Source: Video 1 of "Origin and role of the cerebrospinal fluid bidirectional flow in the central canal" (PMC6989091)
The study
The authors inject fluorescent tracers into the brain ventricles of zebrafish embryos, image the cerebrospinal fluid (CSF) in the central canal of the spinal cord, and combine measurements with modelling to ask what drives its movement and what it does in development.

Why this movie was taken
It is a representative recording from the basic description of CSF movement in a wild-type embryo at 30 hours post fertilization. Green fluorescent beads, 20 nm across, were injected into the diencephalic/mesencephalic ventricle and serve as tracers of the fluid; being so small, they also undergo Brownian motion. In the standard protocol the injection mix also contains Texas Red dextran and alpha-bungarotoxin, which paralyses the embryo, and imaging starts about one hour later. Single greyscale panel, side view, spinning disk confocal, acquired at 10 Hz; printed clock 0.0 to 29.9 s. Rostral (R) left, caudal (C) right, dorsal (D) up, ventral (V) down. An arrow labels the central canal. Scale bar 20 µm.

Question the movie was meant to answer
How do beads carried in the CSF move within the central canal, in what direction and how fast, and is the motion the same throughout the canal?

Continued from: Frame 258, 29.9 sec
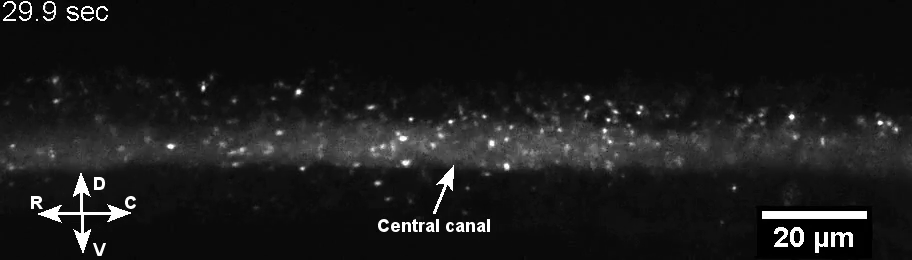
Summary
The central canal is a narrow CSF-filled tube continuous with the brain ventricles; by 0.0 s injected beads have already reached it. Its fluid runs in two opposed streams: caudally in the ventral part, rostrally in the dorsal half, with beads crossing between. Rostral dorsal drift appears by 0.9 s, and motion in opposite directions within one stretch by 2.3 s. Well-followed runs include a ventral bead carried caudally (7.3–8.1 s), a dorsal clump going rostrally (8.2–9.2 s), and one nearly complete loop, if it is the same clump (19.8–22.9 s). Single beads move haltingly, as random jumps on slow streams would make them. A small reversal recurs at one place on the ventral wall (5.0–6.4, 16.9–17.8, 27.6–28.1 s). The pattern persists to 29.9 s while stuck beads stay in place, so fluid moves, not the embryo. From other work, caudally tilted motile cilia line the ventral canal of the embryo (PMC10617989) and probably push fluid there, and the nearly closed tube forces a dorsal return. Cilia and beating were not visible here.

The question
Yes, for direction and approximate speed: motion differs with dorsoventral level. Averaged over many short tracks, beads drift rostrally at about 1.5–2.5 µm/s through most of the dorsal half, are nearly still just ventral of mid-canal, and drift caudally at about 0.5–1.5 µm/s below that. Earlier bead measurements gave similar values (ventral 2.8, dorsal 2.5 µm/s; PMC6143598). Individual runs of 2–10 µm/s are the conspicuous extremes, and fast steps that break the tracking are missed. Motion also varies along the canal: both streams are clear rostral of the arrow and far rostrally, but caudal of the arrow, where beads are densest, the rostral stream dominates and ventral caudal drift is weak. Too few beads move at the caudal end to judge. No shared pulse at about 2–3 Hz is detectable, so a heartbeat moving the whole column by 1 µm/s or more is unlikely. The cause is not tested in this movie, but companion recordings fit local ciliary drive: opposed streams persist in a canal segment closed off by ablation, and are absent in one ciliary mutant and weak in another.

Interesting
1. Just caudal of the arrow, wall fluid repeatedly runs rostrally (5.0–6.4, 17.8, 28.1 s) and fluid beside it rises at about 2 µm/s in both halves of the movie, before sinking farther caudally. A standing eddy, anchored by local cilia or wall shape, could explain this. Confidence is moderate for a fixed vertical current, low to moderate for its cause, since lateral motion is unseen. Imaging labelled cilia and beads together, in volume, would test it.

2. Beads repeatedly cross between streams (9.7, 22.3 s). Much of this could be random motion of the beads, and neighbours do not move together beyond the steady pattern. Diffusion between opposed streams would itself speed the spread of CSF solutes along the cord. Confidence is moderate for the crossing, low for its function. Comparing the spread of a photoactivated tracer in wild-type and cilia-motility mutants would test it.

3. Fixed beads lie mostly dorsal to the canal throughout (0.0–29.9 s), as they do in the ablation recording too, and others seem tethered at its dorsal border. Dorsal cells might take up or bind beads, or beads might be trapped in a remnant of the embryonic midline lumen. Confidence is high that they are fixed, low for the reason. Membrane and endosome markers, imaged from injection onward, would distinguish these.

